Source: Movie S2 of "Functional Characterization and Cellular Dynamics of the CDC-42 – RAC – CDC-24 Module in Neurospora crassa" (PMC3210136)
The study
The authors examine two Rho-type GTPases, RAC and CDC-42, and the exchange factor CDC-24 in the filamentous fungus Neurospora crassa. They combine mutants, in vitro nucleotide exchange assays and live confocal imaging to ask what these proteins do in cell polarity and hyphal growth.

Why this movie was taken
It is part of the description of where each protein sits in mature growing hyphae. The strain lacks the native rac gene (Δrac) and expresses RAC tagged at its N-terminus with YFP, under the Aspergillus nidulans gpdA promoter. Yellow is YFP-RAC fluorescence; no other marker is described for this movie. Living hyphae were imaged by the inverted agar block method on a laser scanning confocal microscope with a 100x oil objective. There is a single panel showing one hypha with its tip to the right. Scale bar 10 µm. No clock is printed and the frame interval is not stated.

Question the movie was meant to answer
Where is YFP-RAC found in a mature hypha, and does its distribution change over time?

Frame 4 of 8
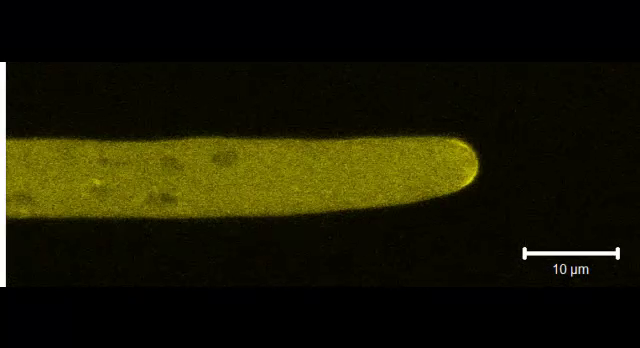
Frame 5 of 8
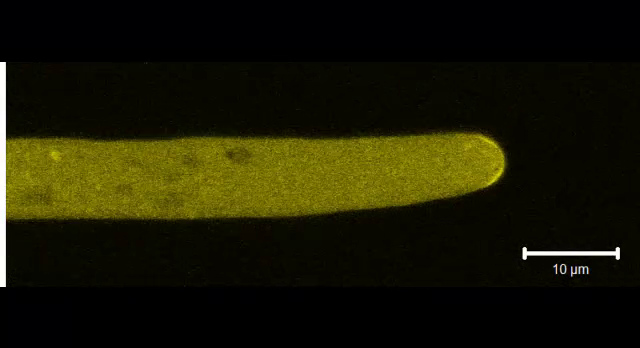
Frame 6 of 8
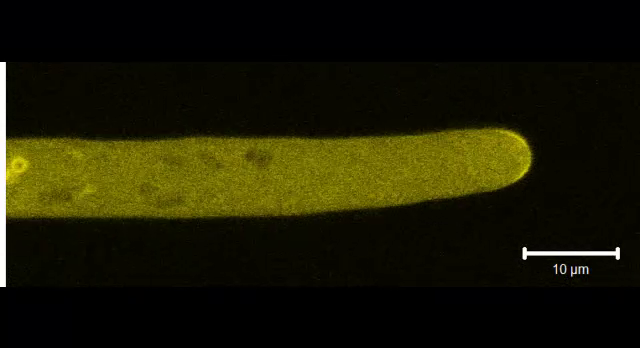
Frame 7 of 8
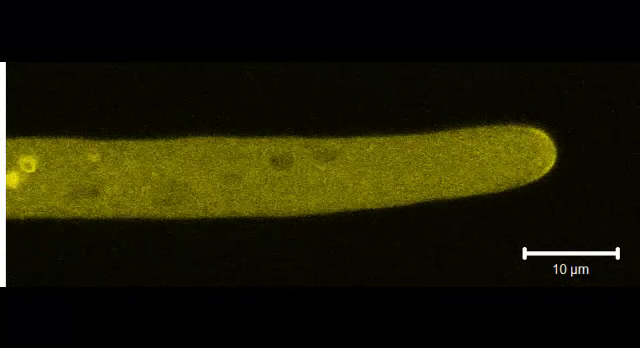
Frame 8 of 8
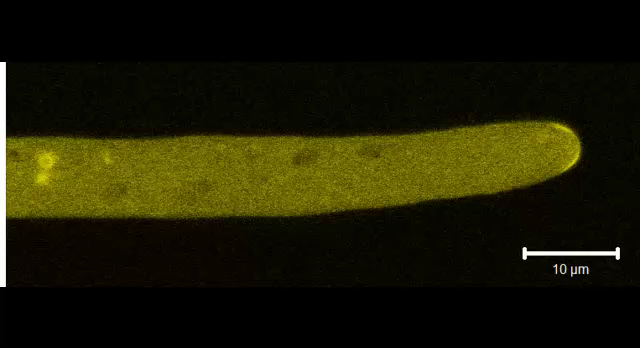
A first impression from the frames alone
RAC coats a hollow endomembrane body as strongly as, or more strongly than, the growth zone. Seen: a rounded body about 1.5 µm across has a RAC-bright rim and a dimmer centre in frames 6 and 7, then looks more filled in frame 8. It and its neighbour are among the brightest RAC structures in the cell and look at least as bright as the apical arcs. Knowledge: Rho GTPases act in vacuole fusion in yeast, and Rac proteins occur on endosomes elsewhere. Inference: RAC may have a second membrane site in mature hyphae, on a vacuole or large endosome, in addition to its polarity role. Strong gpdA-driven expression of a lipid-anchored protein could also load this membrane artificially.

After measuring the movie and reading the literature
RAC rims a hollow body behind the tip
In one growing fungal hypha, a fluorescent polarity protein outlines one small hollow body about 55 µm behind the tip about as brightly as it marks the tip; the body resembles a known late-endosome-like compartment, but no marker was imaged and no second movie shows it.

The tests that would settle this finding are missing: no vacuole or endosome marker, no untagged control, no native-promoter strain. The one repeat that could be tried, the other YFP-RAC movie (S5), came out negative: no hollow body, only specks, although its later frames view cytoplasm far behind the tip. The claim is therefore limited to one body in one hypha.

What is seen is solid. RAC is a polarity GTPase that forms a membrane ring just behind the hyphal apex, and Movie S2 was shown for that. As the tip advances, a hollow body enters the rear of the field 54-57 µm behind the apex. Its rim averages 195 display units against 133 in the centre and about 124 around it in frame 6; in frame 7 the values are 188, 147 and 128; in frame 8 it is nearly filled. The rim is closed in all sectors. It moves forward, 9 then about 18.5 px, but more slowly than the dark organelles (22 and 21 px), so it is inside the cell yet not simply carried at flow speed.

Is it as bright as the growth zone? In raw display units its maxima exceed the apical arcs in 3 of 3 frames (207, 204, 198 against 189, 175, 194). Divided by local background, it is equal in two frames and lower in the third. 'As bright' holds; 'brighter' does not, and neither measures protein amount.

What it is remains inference. Size, ring shape and place fit the prevacuolar compartment of this fungus, a late-endosome-like organelle of 1-3 µm marked by RAB-7 and V-ATPase. These are usually numerous, and only one ring with a solid neighbour is seen here, which counts against. Nuclei appear dark and unrimmed.

The source paper does not mention the body. Its Figure 11B, however, shows one YFP-RAC germling with bright outlines around several round bodies in the spore, unremarked in the legend. This supports internal RAC rims with this construct, at another stage and equally without a marker. Figures 7-10 show none in mature hyphae.

The mechanism is untested. A strong foreign promoter drives the fusion, so a lipid-anchored protein in excess may coat an organelle; autofluorescence at 488 nm is not excluded. A native role would be of interest because NOX-1, functionally linked with RAC-1, lies on the vacuolar system, but I give that reading about 13%. Tagging RAC at its own locus with RAB-7 or VMA-1, plus an anchor-only YFP and an untagged strain, would decide it.

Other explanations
1. Overexpression: excess lipid-anchored YFP-RAC loading a vacuole, autophagic body or aggregate; about 28%. For: gpdA promoter, strong cytosol, a single event, filled bright neighbour, absence in S5. Against: thin closed rim, functional fusion. The organelle may be the same as in the best explanation. 
2. Autofluorescent or refractile body, or debris; about 15%. For: 488 nm excitation with 515-530 nm emission, no untagged control, single event. Against: no similar ring seen in the CDC-42 or CDC-24 strains, but these are a few different hyphae, so the test is weak. 
3. Nuclear envelope or perinuclear ER; about 4%. Against: the dark nucleus-like patches in the same frames are unrimmed; they were not stained. 
4. Image artefact or compression; about 3%. Against: three frames, forward movement, no clipping.

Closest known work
PMC10124863 (opened at passages; nearest known result): N. crassa prevacuolar compartments, same size, shape and position, marked by RAB-7 and VMA-1. Different: RAC is not among the markers in the passages read. 
PMC3210136 (source, opened): same strain and construct; Fig 11B shows similar internal outlines in one germling without comment; mature hyphae not reported. What is left as new is only one unremarked RAC-rimmed body in one mature hypha. 
PMC6702951 (opened at passages): NOX-1 on the N. crassa vacuolar system, RAC-1 named as regulatory partner; passages read do not localise RAC. 
PMC10969153 (opened, word search): yeast Rho5/Rac1 review; no passage on vacuole or endosome was returned. 
PMC6121567 (abstract only): yeast Rho5 moves from plasma membrane to mitochondria on starvation. 
PMC4059726 (abstract only): the Rac regulator ARHGAP22 on endosomes in animal cells, with forced expression producing enlarged vesicles.

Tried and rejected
- Ring detector as a count across movies: first run gave no output; the repeat also scores apical caps, so it serves only to choose places to look at. 
- 'Brighter than the growth zone': not kept, since the excess vanishes after division by local background. 
- My first reading that the body moves at the speed of the flow: withdrawn, it lags (9 against 22 px). 
- My first reading that S5 does not cover the region: withdrawn, its late frames do view rear cytoplasm. 
- Spitzenkörper-like cap in S6 rejected by position. Nuclear envelope judged unlikely because dark nuclei are unrimmed. 
- Searches for Rac or Cdc42 on vacuoles returned no direct match; recalled yeast vacuole-fusion work on Rho GTPases was not retrieved and stays a lead.

